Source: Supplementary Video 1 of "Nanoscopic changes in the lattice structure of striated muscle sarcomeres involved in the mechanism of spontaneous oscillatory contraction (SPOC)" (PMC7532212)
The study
The authors use myofibrils from glycerinated rabbit psoas (skeletal) muscle, which lack working cell membranes, and measure sarcomere length and the width of the A-band during SPOC. SPOC is a known auto-oscillation of sarcomeres at intermediate activation with fixed chemical conditions. Other experiments add dextran or trypsin; none is mentioned for this movie.

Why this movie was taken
It is the example recording for the width measurement. One myofibril lies horizontally in ADP-SPOC solution (MgATP, MgADP and phosphate, no added calcium). With optical tweezers, a pair of polystyrene beads (0.535 µm) was attached to the two lateral sides of one sarcomere's A-band, near its centre (M-band), as position tracers. Phase contrast, no fluorescence, single panel. The paper says I-bands are the bright narrow bands; their spacing gives sarcomere length. 30 frames per second; printed clock 0.00 to 9.97 s; about 25 °C. Scale bar 2 µm. Whether the ends are held by needles or stuck to glass is not stated for this movie.

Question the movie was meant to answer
Does the width of the A-band change over time in SPOC solution, and if so, how does it relate to sarcomere length?

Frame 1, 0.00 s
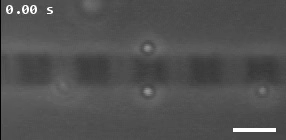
This is a single myofibril, a chain of sarcomeres in series. In each one, myosin thick filaments form the A-band, are crosslinked at the M-band, and overlap actin filaments anchored at the Z-lines; titin ties thick filaments to Z-lines and resists stretch. With no working membrane or calcium release, the solution sets activation. In other work, ADP-bound heads hold actin strongly and help switch on thin filaments without added calcium, while phosphate favours weakly bound, non-force-generating heads. This intermediate activation lets sarcomeres shorten slowly and then yield and lengthen rapidly.

The experiment asks whether the filament lattice also changes sideways. Cross-bridges pull radially as well as axially, and without a membrane the lattice is not obliged to keep constant volume, so width need not simply mirror length.

The sarcomeres now look well ordered and similar in length, roughly 2.6–2.7 µm by the scale bar, with protein-dense A-bands about 1.5 µm long separated by wide I-bands, so overlap is partial. The paired beads flank the middle A-band near its M-band, about 2.0 µm between centres, implying a width near 1.5 µm once one bead diameter is subtracted. One frame cannot show whether any sarcomere is shortening, lengthening or paused.

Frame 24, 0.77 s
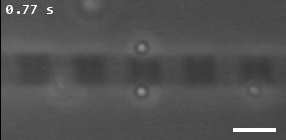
The myofibril is active: the recording opens on the tail of a yielding event, and all visible sarcomeres then turn to slow shortening. In the first 0.2 s the two spacings on the side of the lone bead (the one on the end sarcomere) open by roughly 0.1 µm each, while those on the opposite side have already begun to close. Heads on the lone-bead side were therefore probably the last to release.

From about 0.4 s all four spacings close together, at roughly 0.2 µm/s each, reaching 2.54–2.66 µm. Attached cross-bridges are probably increasing filament overlap, as in SPOC's slow shortening phase. Meanwhile the bead-marked A-band travels about 0.2 µm away from the lone bead, returns by about 0.5 s, then moves nearly 0.3 µm the same way again. Neighbouring A-bands share much of this motion, so sarcomeres outside the view are probably changing length and tugging this stretch.

The paired beads move apart from about 2.01 to 2.045 µm, mostly in the first 0.3 s. The filament lattice therefore widens by about 2%, the direction expected if width varies inversely with length, although this first rise begins while part of the chain is still long.

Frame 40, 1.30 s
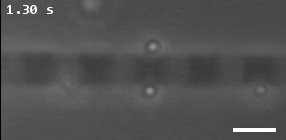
The chain swings from shared shortening into uneven length change as a new yielding event begins. Until about 0.93 s the visible A-bands move together, about 0.1 µm away from the lone bead. They then reverse and speed up to roughly 2 µm/s, probably because sarcomeres beyond the far end have yielded. On the lone-bead side the two A-band spacings still close by 0.05–0.1 µm each, consistent with cross-bridges increasing overlap. At the opposite end the outermost spacing reaches about 2.48 µm near 1.17 s and then opens by about 0.1 µm by 1.30 s. Probably strained heads there detach cooperatively, letting stronger neighbours and titin pull that region out.

The paired beads begin level along the axis, but one ends about 0.13 µm ahead of the other. The two sides of the A-band may therefore be pulled unequally, shearing the lattice, although a shifting bead attachment could also do this. Their transverse separation creeps up to about 2.06 µm by 1.1–1.2 s and has only just begun to fall. The lattice is thus at its widest while its own sarcomere is shortest.

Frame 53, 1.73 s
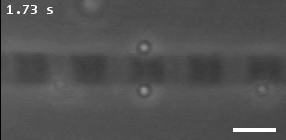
The myofibril now goes through the fast lengthening phase, which travels toward the lone bead as a wave. The end farthest from that bead is already half extended. The spacing next to it, beside the marked A-band, is half open by about 1.37 s, the one on the marked A-band's other side by about 1.53 s, and the last by about 1.60 s. The visible stretch gains roughly 0.6 µm and levels off near 1.7 s. Probably each yielding sarcomere strains the heads in the next, so detachment spreads cooperatively while neighbours and titin pull filaments apart.

The paired beads draw level by 1.53 s, so their earlier offset was more likely reversible lattice shear than a slipping attachment.

Their separation also falls from about 2.05 to 2.00 µm, half of it by 1.43 s, between the opening of the marked A-band's two sides. The A-band therefore narrows as its own sarcomere lengthens, by about 3.5%, close to constant-volume behaviour. It then starts to widen again slightly, to about 2.01 µm, while the last spacings finish opening.

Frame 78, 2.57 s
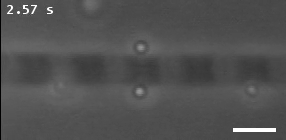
The sarcomeres have re-entered slow shortening. Cross-bridges are probably re-forming and pulling actin back into the A-bands, because the A-bands keep their length while the four spacings close from about 2.7 to 2.5–2.6 µm. This takes 0.8 s, or roughly 0.2 µm/s per sarcomere, about a sixth to an eighth of the yielding speed. With slow shortening following fast lengthening, the chain now shows the sawtooth asymmetry typical of SPOC at constant solution conditions.

The marked A-band moves about 0.2 µm toward the lone bead by 2.13 s, then nearly 0.4 µm back, so sarcomeres out of view are probably still pulling unevenly.

From 2.00 s one paired bead again leads the other, by about 0.06 µm in the same sense as before. That supports reversible shear during shortening.

The pair's separation rises from roughly 2.01 to 2.045 µm. The lattice therefore widens by about 2.3% as its sarcomere shortens, opposite to the earlier narrowing, and somewhat less than the 3% that constant volume would require over this stretch.

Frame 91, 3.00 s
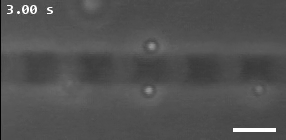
Slow shortening is ending, and yielding has just begun again at the far end. On the lone-bead side, the A-band spacings close by nearly 0.1 µm each, so cross-bridges there still increase overlap. The outermost spacing on the opposite side stops closing near 2.80 s and then opens by about 0.08 µm, with its neighbour starting to follow.

After drifting about 0.1 µm away from the lone bead until 2.70 s, the marked sarcomere and its neighbours reverse. They then travel nearly 0.6 µm toward that bead, peaking above 2 µm/s. Sarcomeres beyond the far end have probably yielded, letting still-attached ones haul this stretch along. The same reversal came at 0.93 s, suggesting a period near 1.75 s.

The paired beads are almost level at 2.70–2.80 s, then separate axially by about 0.13 µm in the same sense as before. This ties the shear more to fast displacement than to slow shortening, as I suggested earlier.

Their transverse separation stays between about 2.045 and 2.06 µm, so the lattice remains wide while its own sarcomere is short.

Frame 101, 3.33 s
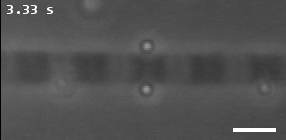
The fast lengthening phase has recurred and spread again as a wave toward the lone bead. The marked A-band is still carried slightly that way until about 3.10 s, while spacings at the opposite end open. The two on the lone-bead side follow, half open at about 3.20 and 3.27 s, and together gain nearly 0.4 µm by 3.33 s. All four rise from roughly 2.5 to 2.7 µm, while yielding sarcomeres drive the marked A-band back away from the lone bead. The previous wave came about 1.7 s earlier, supporting that period; sequential cross-bridge detachment remains the likely mechanism.

The paired beads' axial offset falls from about 0.14 to 0.04 µm during this rapid recoil, so shear does not follow speed alone, as I suggested; direction or unequal loading probably matters.

Their separation drops from about 2.05 to 1.99 µm by 3.23 s as the marked sarcomere lengthens, then edges back to about 2.005 µm. This second narrowing, about 4% of the A-band width, repeats the inverse length–width coupling and is about what constant volume would require.

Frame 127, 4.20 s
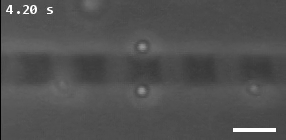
The sarcomeres have returned to slow shortening, the third such phase in the movie. Cross-bridges are probably rebinding and raising filament overlap, because the A-bands keep their length while their spacings close from about 2.7 to 2.5–2.6 µm, at roughly 0.2 µm/s per sarcomere. The spacing nearest the lone bead stays longest, about 2.64 µm. It yielded last and was still opening until about 3.57 s, so it is lagging in its recovery.

The marked A-band drifts about 0.1 µm toward the lone bead by 3.90 s, then is carried about 0.3 µm back, mostly after 4.07 s. This repeats the motion seen about 1.7 s earlier, so the sarcomeres out of view probably keep a stable phase relation to this stretch.

The paired beads stay within about 0.05 µm of level, even during that fast return, so the larger shear belongs to the haul toward the lone bead, not to shortening or speed as such.

Their separation rises from about 2.005 to 2.045 µm. The lattice thus widens by about 2.5% while its sarcomere shortens by 5%, in line with constant volume over this stretch.

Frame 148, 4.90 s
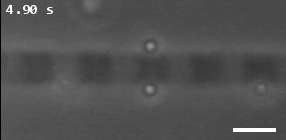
The third yielding wave has started, about 1.7 s after the last, and is now crossing the marked sarcomere. Until about 4.43 s the sarcomeres finish shortening slowly while the chain drifts about 0.2 µm away from the lone bead. It then reverses, and the marked A-band is hauled roughly 0.6 µm toward that bead by 4.80 s, probably by sarcomeres beyond the far end yielding.

The outermost far spacing opens by about 0.2 µm between 4.60 and 4.80 s, and its neighbour by about 0.15 µm by 4.90 s, while the two lone-bead-side spacings stay near 2.5 µm. The wave front is therefore probably splitting the marked sarcomere, with heads detaching in one half while the other still holds.

The paired beads are close to level until 4.53 s, offset by about 0.12 µm during the haul, and nearly level again as the A-band turns back, supporting shear tied to that haul. Their separation climbs to about 2.06 µm by 4.67 s, holds during the haul, and drops by roughly 0.05 µm only in the last 0.1 s. This third narrowing shows the lattice responding within about 0.1 s of local lengthening.

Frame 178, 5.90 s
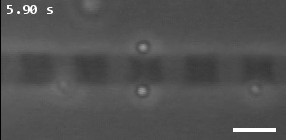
The third yielding wave finishes crossing the visible chain, and the sarcomeres then return to slow shortening. Between 4.90 and 5.07 s the two lone-bead-side spacings gain nearly 0.2 µm each, which supports the view that the wave front was passing through the marked sarcomere. All four spacings sit near 2.7 µm until about 5.23 s, then close to about 2.5–2.65 µm at roughly 0.2 µm/s per sarcomere, with A-bands of steady length. Cross-bridges are probably rebinding and restoring overlap, as in earlier cycles.

The marked A-band recoils about 0.2 µm from the lone bead by 5.07 s, creeps slightly back toward it, then moves about 0.2 µm away again after 5.73 s. This repeats the previous cycles, so the unseen sarcomeres probably keep their phase relation.

The paired beads stay within about 0.05 µm of level. Their separation reaches its low, about 1.99 µm, near 4.93 s, before the last spacings have finished opening, then rises to about 2.035 µm. That 3% widening is about what constant volume would give for this much shortening.

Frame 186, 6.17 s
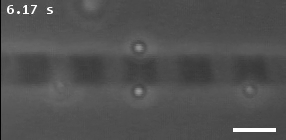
The sarcomeres are still in slow shortening, late in the fourth such phase, and no yielding is visible yet. The outermost A-bands draw together by about 0.2 µm in 0.27 s, or roughly 0.05 µm per sarcomere. This matches the earlier rate near 0.2 µm/s, so attached cross-bridges are probably still increasing filament overlap.

The marked A-band is carried steadily about 0.2 µm away from the lone bead. The A-band farthest from that bead also moves outward by about 0.15 µm, so unseen sarcomeres beyond it are probably shortening too, while those past the lone-bead end give way. A bead off the myofibril stays put, which argues against stage drift. If the 1.7 s period holds, this drift should soon reverse, as it did after 4.43 s.

The paired beads are almost level, consistent with shear being confined to the haul toward the lone bead. Their separation stays near 2.03 µm. Shortening this small would widen a constant-volume lattice by only about 1%, so the steady width does not count against coupling.

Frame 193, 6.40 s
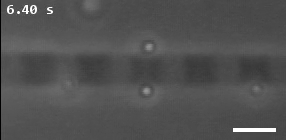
The chain has made the predicted reversal, as the sarcomeres on the lone-bead side finish shortening and the next yielding wave approaches. The marked A-band pauses until about 6.20–6.23 s, then is hauled about 0.4 µm toward the lone bead, near 2.5 µm/s at first and slower by 6.40 s. Similar reversals near 0.93, 2.70 and 4.43 s put the period at about 1.75 s.

The farthest A-band moves about 0.15 µm the same way, so sarcomeres beyond it have probably yielded. The two lone-bead-side spacings close by about 0.05 µm each, perhaps because their attached cross-bridges now shorten against less load. The outermost far spacing opens by about 0.08 µm, so yielding may be just entering the visible chain.

The paired beads start level, then offset by about 0.12 µm during the haul, again tying lattice shear to this phase. Their separation edges up from about 2.03 to 2.045 µm. The lattice thus shows no narrowing before its own sarcomere lengthens, and widens slightly as that sarcomere reaches its shortest.

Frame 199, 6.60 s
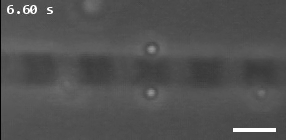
The fourth yielding wave has now reached the visible sarcomeres, about 1.7 s after the third. The marked A-band is still carried toward the lone bead until about 6.57 s, by a little over 0.15 µm and ever more slowly. The A-band farthest from that bead advances less and falls back slightly by 6.60 s, so the two far-side spacings together lengthen by nearly 0.2 µm. The lone-bead side gains nothing by its A-bands, which sit near 2.5 µm. Heads in the far half of the marked sarcomere are therefore probably detaching while those in the other half still hold.

The paired beads' axial offset shrinks from about 0.12 to 0.03 µm as the trailing side catches up, again showing that the lattice shear is reversible. Their separation falls by about 0.03 µm, mostly after 6.50 s, so the A-band narrows as lengthening arrives in its own sarcomere. The chain also shifts sideways by about 0.1 µm, most at the lone-bead end. A free bead shifts slightly too, so uneven tension is only part of the cause; the pair's separation largely cancels this.

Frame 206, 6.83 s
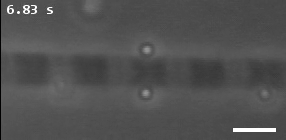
The fourth yielding wave crosses the marked sarcomere and runs to the lone-bead end. The marked A-band recoils about 0.25 µm from the lone bead, nearly all between 6.63 and 6.73 s, while the lone bead moves about 0.15 µm the other way. The adjoining lone-bead-side spacing opens mainly in that window. The outermost keeps extending toward 6.83 s, and the two gain about 0.4 µm together, against roughly 0.1 µm or less for each far-side spacing. This fits heads in the marked sarcomere's other half now releasing, letting neighbours and titin pull filaments apart. All four spacings reach about 2.7 µm and the marked A-band stops, so rebinding or tension balance has probably halted yielding there.

The paired beads stay within about 0.06 µm of level. Their separation falls a further 0.02 µm, to just under 2.00 µm by 6.67 s, and then edges back to about 2.005 µm. With the earlier part, the A-band has narrowed by about 3.3% in this wave, slightly less than the 4% constant volume would need. The narrowing accompanies the release of the marked sarcomere's two halves, and widening resumes while the last spacing is still opening.

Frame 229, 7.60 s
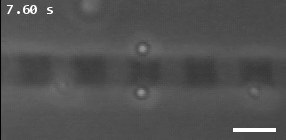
The sarcomeres have switched from yielding back to slow shortening, the fifth such phase. Cross-bridges are probably rebinding and pulling actin deeper into A-bands of roughly unchanged length. The outermost visible A-bands draw together by about 0.5 µm, and the spacings fall from roughly 2.7 to 2.55–2.65 µm. At about 0.2 µm/s per sarcomere, this repeats the earlier rate, so the solution seems to sustain the same force-generating state each cycle. The spacing nearest the lone bead remains longest, consistent with that end having yielded last.

The marked A-band stays nearly still until about 7.40 s while its neighbours close in from both sides, so the pull on it is roughly balanced. It then moves about 0.2 µm away from the lone bead. If the 1.75 s period holds, this drift should reverse near 7.9–8.0 s.

One paired bead leads the other by 0.05–0.08 µm throughout, so the A-band does not become quite level this time, even without a haul. Their separation rises by nearly 0.03 µm, against about 0.035 µm for constant volume. The lattice again widens as its sarcomere shortens, at or slightly below the constant-volume amount.

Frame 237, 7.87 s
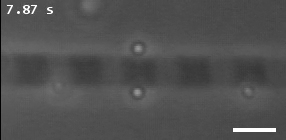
The sarcomeres are still shortening slowly, late in the fifth such phase, and yielding has not yet begun in view. The visible chain loses nearly 0.2 µm in 0.27 s, close to the usual rate. Three of the four spacings share this, so attached cross-bridges there probably still increase overlap. The outermost spacing at the far end has stopped closing, near 2.53 µm, so force and load may be balancing there first, where earlier waves entered.

The marked A-band travels steadily about 0.2 µm away from the lone bead, and the A-band farthest from that bead moves about 0.15 µm the same way, while a bead off the myofibril barely moves. Sarcomeres beyond the far end are therefore probably still shortening and drawing this stretch toward them. The same drift occurred near 6.17 s, about one period earlier, so the reversal predicted for 7.9–8.0 s should be imminent.

The paired beads remain nearly level, and their separation edges up from about 2.03 to 2.04 µm. So little shortening would widen even a constant-volume lattice by only about 1%, so this small rise agrees with the coupling but hardly tests it.

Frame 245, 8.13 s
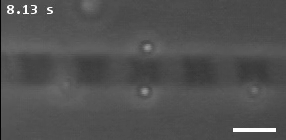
The chain reverses on schedule, and sarcomeres beyond the far end are probably yielding, which lets those still holding haul this stretch toward the lone bead. The marked A-band's beads barely move until 7.90 s. They then travel about 0.35–0.4 µm, near 2 µm/s until 8.03 s and slower afterward. The previous reversal came at about 6.20 s, so the period is holding near 1.7 s.

The farthest A-band follows by only about 0.15 µm, so the outermost far spacing opens by nearly 0.1 µm. Yielding has probably begun there, more gradually than in earlier waves, while the next spacing still holds near 2.47 µm. On the lone-bead side the spacings close by about 0.1 µm together, so attached cross-bridges there are probably still increasing overlap.

The paired beads' axial offset grows to about 0.12 µm, again with the haul. Their separation stays near 2.04 µm, which again argues against narrowing before the marked sarcomere itself lengthens.

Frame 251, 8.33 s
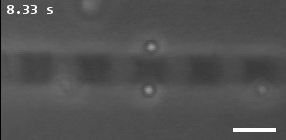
The fifth yielding wave moves from the far end into the marked sarcomere and crosses it, about 1.7 s after the fourth. The two far-side spacings gain roughly 0.15 µm together, mostly by 8.27 s, because the marked A-band is carried toward the lone bead while the farthest A-band hardly moves. The lone-bead side then opens by nearly 0.2 µm between its beads, mainly after 8.27 s: the lone bead keeps moving outward as the marked A-band stops and perhaps starts back. This order again fits heads detaching in one half of the marked sarcomere before the other.

The paired beads' separation falls from about 2.04 to 2.005 µm, slowly at first and most in the last frames. Constant volume would predict about 0.03 µm, so the narrowing fits. Their axial offset stays near 0.12–0.14 µm, unlike the previous wave, when it had shrunk before the recoil. Shear therefore need not relax before the A-band narrows.

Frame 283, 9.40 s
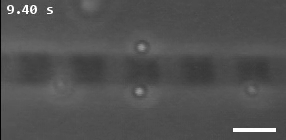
The last completed yielding wave finishes, and the sarcomeres then shorten slowly for the sixth time. By 8.50 s the lone-bead side has gained another 0.3 µm or so while the marked A-band recoils about 0.24 µm, so heads there probably release last. From 8.70 to 9.40 s the four spacings close from about 2.7 to 2.5–2.6 µm at the usual 0.2 µm/s or slightly more, as rebinding cross-bridges probably restore overlap. The spacing nearest the lone bead again stays longest.

The marked A-band drifts about 0.2 µm toward the lone bead by 9.03 s, more than in earlier cycles, then roughly 0.4 µm back. Unseen sarcomeres are probably pulling less regularly.

The paired beads' separation first drops to about 1.985 µm at 8.40 s, the narrowest of the movie, then rises to about 2.05 µm, some two-thirds of it by 9.03 s. That is a little more than the 0.05 µm expected at constant volume.

Their offset drops to 0.05 µm at the recoil, then regrows to 0.13 µm and stays near 0.1 µm through the backward drift, so I was wrong to confine shear to the haul.

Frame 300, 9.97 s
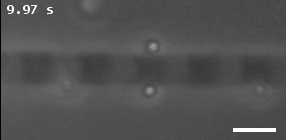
The sixth yielding wave enters from the far end as the recording stops. The sarcomeres finish shortening while the marked A-band drifts nearly 0.2 µm away from the lone bead. At about 9.63 s it reverses and is hauled roughly 0.7 µm back, at 2–2.5 µm/s. The previous reversal was near 7.90 s, so the period is still about 1.7 s.

The outermost far spacing opens from about 2.47 to 2.7 µm, half of it by 9.80 s, its neighbour by about 0.1 µm. The lone-bead side loses nearly 0.2 µm in total, so heads there probably still hold and shorten while those at the far end release.

The paired beads' offset falls to 0.04 µm, then grows to about 0.16 µm during the haul. Their separation stays between about 2.035 and 2.055 µm, as expected before the marked sarcomere lengthens. In every full cycle the A-band has been wide while its sarcomere was short and narrow while it was long, so width varies inversely with length. The swing is close to constant volume, though the volume need not be exactly constant within each cycle.

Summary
This membrane-free myofibril works as a chain of coupled sarcomeres whose solution stays fixed, so the rhythm must come from the contractile machinery itself. Attached cross-bridges slowly draw actin into A-bands of roughly steady length. Heads then probably detach cooperatively, and neighbours and titin pull the yielding sarcomere out. A-band spacings ran between about 2.7 and 2.47 µm, closing at roughly 0.2 µm/s per sarcomere and yielding about six to eight times faster. The movie opens on the tail of one yielding wave (0–0.2 s). Reversals toward the lone bead followed near 0.93, 2.70, 4.43, 6.20, 7.90 and 9.63 s, a period of about 1.74 s. After each, yielding entered from the end opposite the lone bead. The next five waves crossed the view, with the last visible spacing half open near 1.60, 3.27, 5.03, 6.77 and 8.43 s, and slow shortening followed each. Another was just entering at 9.97 s. The large shared movements show that sarcomeres out of view also pulled on this stretch.

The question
Answered for this A-band. Its width changes in every cycle, inversely with sarcomere length. The paired beads were about 2.05–2.06 µm apart when the marked sarcomere was short (1.1–1.2, 2.87, 4.67, 6.43, 9.33 s) and about 1.99–2.00 µm when it was long (1.53, 3.23, 4.93, 6.67, 8.40 s), against a frame-to-frame scatter near 0.006 µm. After subtracting one bead diameter, width swung between about 1.45 and 1.53 µm. Each lengthening narrowed the A-band by 3.3–4.7%; constant volume predicts 3.7–4.6%. The peak-to-peak swing is therefore close to constant volume. Over whole cycles the dependence is somewhat weaker, because the A-band starts widening again while the last spacings are still opening and its slow widening is shallower. Whether volume is truly constant thus stays open, since bead contact geometry and smearing of the dim stripes could account for part of this. Other work also found that stretching resting rabbit psoas myofibrils narrows the A-band (PMC4832248).

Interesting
First, yielding always travelled from the same end, at roughly 12 sarcomeres/s, and in all five complete waves the spacing on the far side of the marked A-band opened about 0.1 s before the one on its other side. Half-sarcomeres may therefore yield separately, with stretch passed along the chain. I am sure of the direction, moderately of the half-sarcomere reading, because Z-lines are not resolved. One model passes such waves between half-sarcomeres through the mismatch in lattice width across the Z-disc (PMC6597731). Labelling Z-lines, or stretching one end to start a wave, would test this.

Second, one paired bead led the other by 0.12–0.16 µm during hauls (1.30, 3.00, 8.20, 9.97 s), nearly always in the same sense (0.06 µm the other way at 0.20 s), and came close to level at 6.17 s. The dark stripes of the marked A-band and its neighbours leaned the same way in several of these episodes, though the marked one hardly did at 8.2 s. This supports reversible lattice shear from unequal pull, but bead rocking may add to it. My confidence is moderate. Several bead pairs or labelled M-bands would decide.

Third, the A-band narrowed only once its own sarcomere lengthened, at about the time its two sides opened in turn (for example 6.50–6.67, 8.27–8.40 s), suggesting local coupling through cross-bridges or titin. My confidence is moderate for the timing and low for the cause. Cutting titin would test it.

